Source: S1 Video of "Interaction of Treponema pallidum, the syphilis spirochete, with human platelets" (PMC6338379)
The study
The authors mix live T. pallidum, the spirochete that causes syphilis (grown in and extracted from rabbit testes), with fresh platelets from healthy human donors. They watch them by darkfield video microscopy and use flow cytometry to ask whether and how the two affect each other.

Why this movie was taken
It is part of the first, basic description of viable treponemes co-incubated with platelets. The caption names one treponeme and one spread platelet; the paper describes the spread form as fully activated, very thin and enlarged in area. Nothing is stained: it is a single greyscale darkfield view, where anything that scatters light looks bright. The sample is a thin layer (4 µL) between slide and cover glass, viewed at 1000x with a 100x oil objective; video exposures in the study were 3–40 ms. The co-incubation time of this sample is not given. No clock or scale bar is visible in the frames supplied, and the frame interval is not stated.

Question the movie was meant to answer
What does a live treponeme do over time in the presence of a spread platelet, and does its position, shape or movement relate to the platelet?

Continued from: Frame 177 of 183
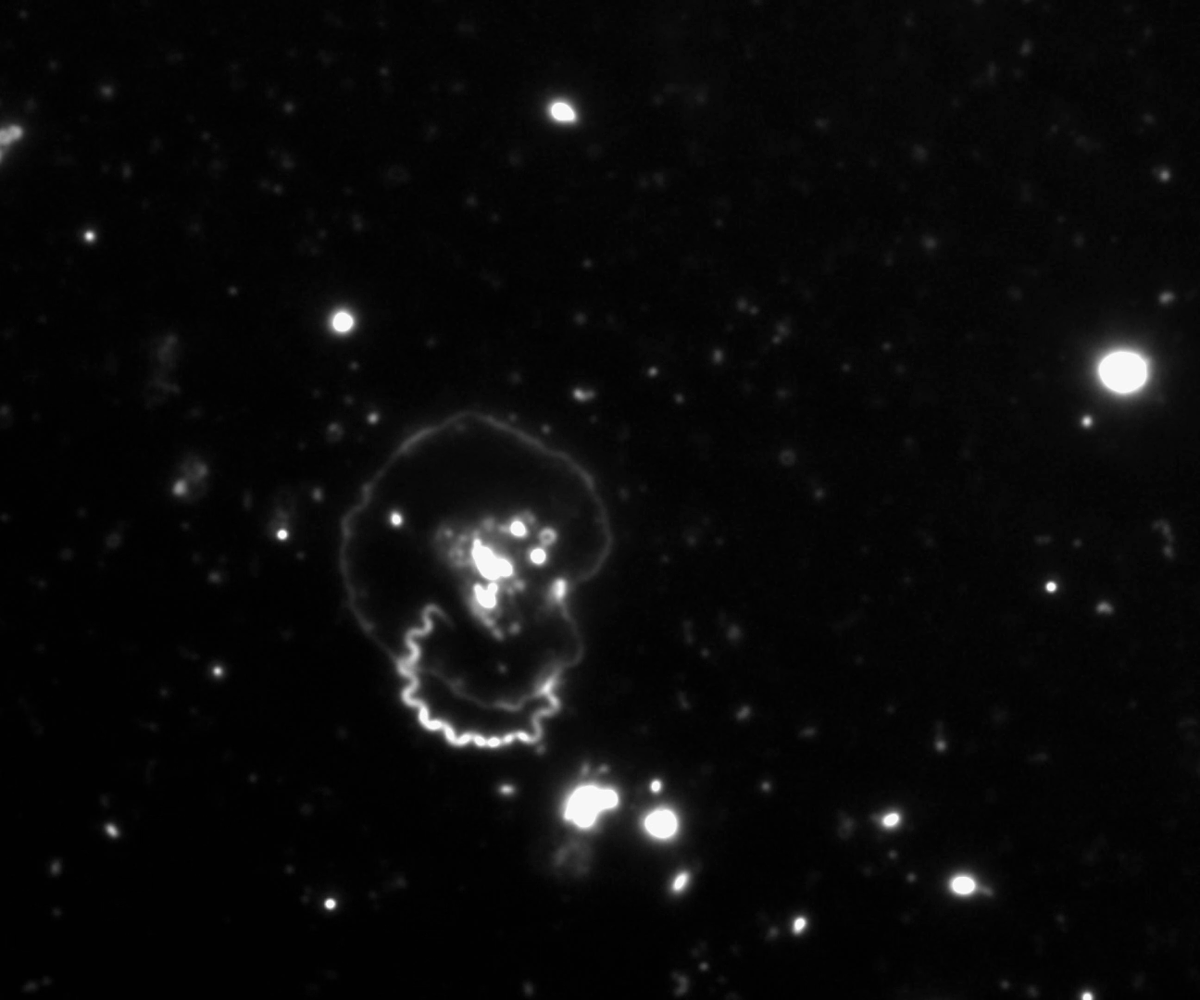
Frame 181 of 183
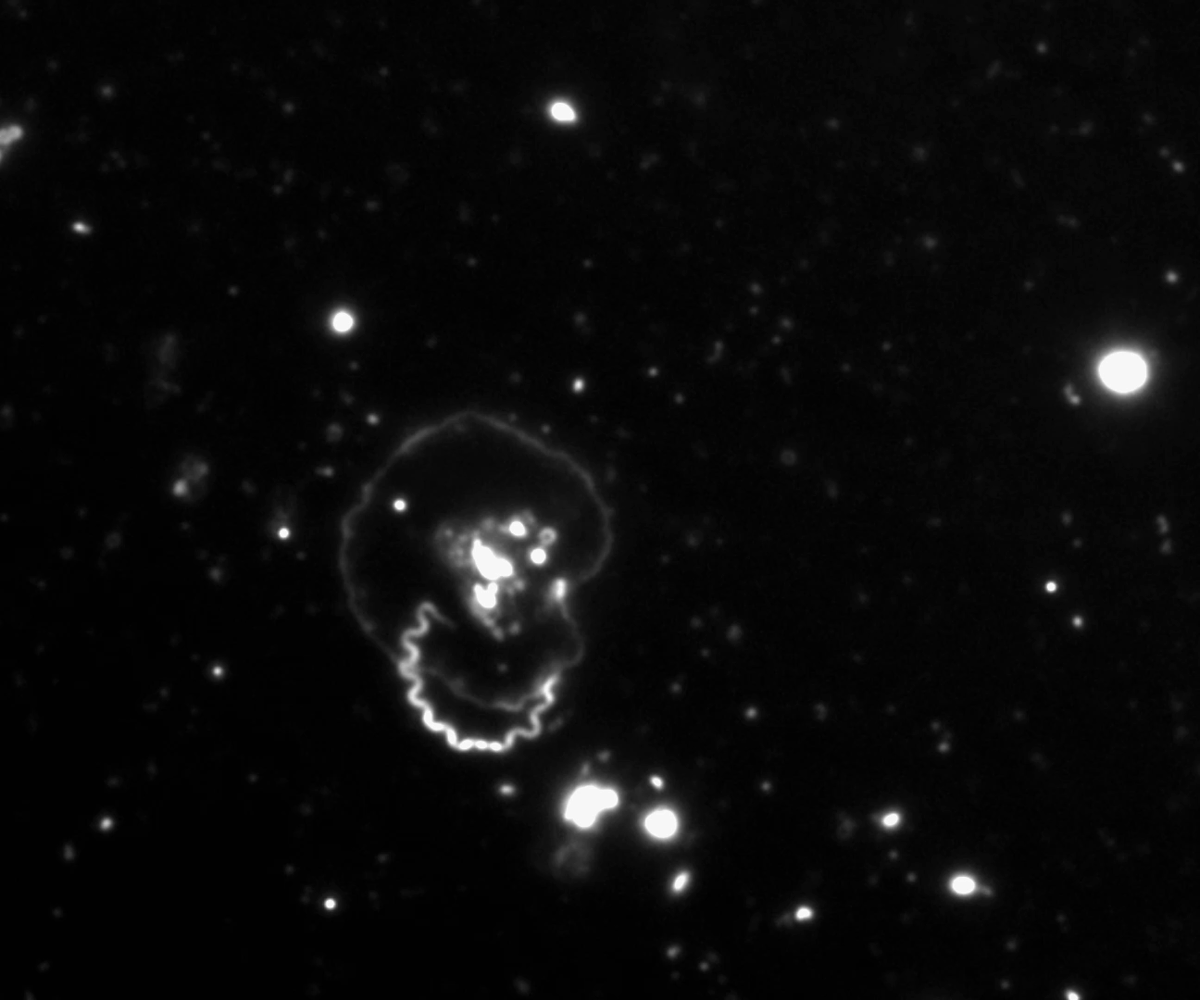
The treponeme settles into an open, U-shaped arc outside the platelet's lower margin, its two ends still at their old places. The sharp zigzag near the thickened margin relaxes into shallower, more regular waves, and the lowest part bows slightly farther out, so slack from that bend has probably passed into the arc. The beaded, edge-on stretch shrinks to a few beads at the bottom while waves face the viewer on both sides. Periplasmic flagella rolling the cell could do this, though elastic relaxation would look similar.

The core-side tip barely moves as the adjoining bend shifts slightly, again consistent with a small pivoting hold. A loose particle within the platelet's outline also shifts, so free objects are still jostled while this tip stays put; that favours a hold over chance overlap, without showing whether it is to platelet or glass.

Over the movie so far, the bacterium has kept bending and reaching out without leaving, while the platelet's core and edge have shown no visible response.

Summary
A *T. pallidum* cell changes shape and reaches repeatedly over a fully spread platelet without swimming away. Only frame numbers are available as times, and the 183 frames hold about 76 distinct views at uneven intervals. The platelet is a thin, anucleate lamella with a granule-rich center; its core and outline stay still. The bacterium is flexible; known flagella rotating inside its periplasm may drive its bending, with elastic recoil and thermal motion contributing. Steady rotation is not visible, however: while the free end flips, the waves on the strand over the lamella hold nearly the same positions (frames 95–140).

At frame 1, the cell lies folded between core and margin. By frame 30, one end has crossed to the lower margin, where it crumples by frame 46 and loosens by frame 58. Between about frames 69 and 144, it reaches beyond the platelet four times and folds back each time. Meanwhile, the loop near the core loses its crossing (about frame 91), shows a thin tapered tip, probably the other end, and collapses to a hook by frame 144. By frames 154–157, the middle sweeps outside the platelet, and by frame 181 the cell forms an open U with both ends still over or against the platelet.

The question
This movie answers it partly. The treponeme keeps changing shape and stays with the platelet (frames 1, 58, 108, 154 and 181). Its position relates to the platelet through two places: the tapered core-side tip stays within about a third of a wave of one point wherever it can be seen (frames 93–181) while the middle swings by well over a wave, and the other end repeatedly returns to the thickened margin (frames 86, 108, 128 and 144). The middle moves freely (frames 154–181), so the cell is not held along its length.

The platelet neither contracts nor engulfs it visibly. The movie cannot show whether the bacterium binds platelet, glass or neither, nor whether the platelet alters its motility, because there is no platelet-free comparison, depth information or time scale. In the study's S2 movie, one treponeme does pull clear of a spread platelet, so leaving is possible.

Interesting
1. The margin-side end leaves and returns four times (frames 69–144). The margin was already thickened before the end arrived (frame 1). This could be weak, reversible adhesion or a short free length revisiting one place. Several flips are caught in a single doubled or smeared view (frames 80, 124 and 142), so they are abrupt. I am confident of the returns, unsure of the cause. Timed dwell measurements, with platelet integrins or bacterial fibronectin adhesins blocked, could separate these.

2. The waves seldom travel. Broad waves and closely spaced beads coexist along one cell (frames 108 and 181), as a near-flat wave seen partly edge-on would give, and the lower stretch stays beaded for long runs. In the study's S5 movie, by contrast, waves run steadily along a platelet-held treponeme. This cell's rolling therefore seems slow, local or intermittent, perhaps because contact or entanglement resists it, or because the cell is less active. I am fairly confident of the contrast, less of its cause. Fast three-dimensional imaging of held and free cells could test it.

3. The core-side tip behaves like a small pivot (frames 93–181). It could be adhesion concentrated at one pole, or a snag. On cultured epithelial cells, *T. pallidum* also shows stable attachment by a single pole with the other pole free (PMC13720188), which makes polar adhesion plausible here. Confidence is moderate for the pivot, low for its cause. Gentle flow or optical-tweezer pulling, with interference-reflection imaging, could distinguish platelet from glass attachment.

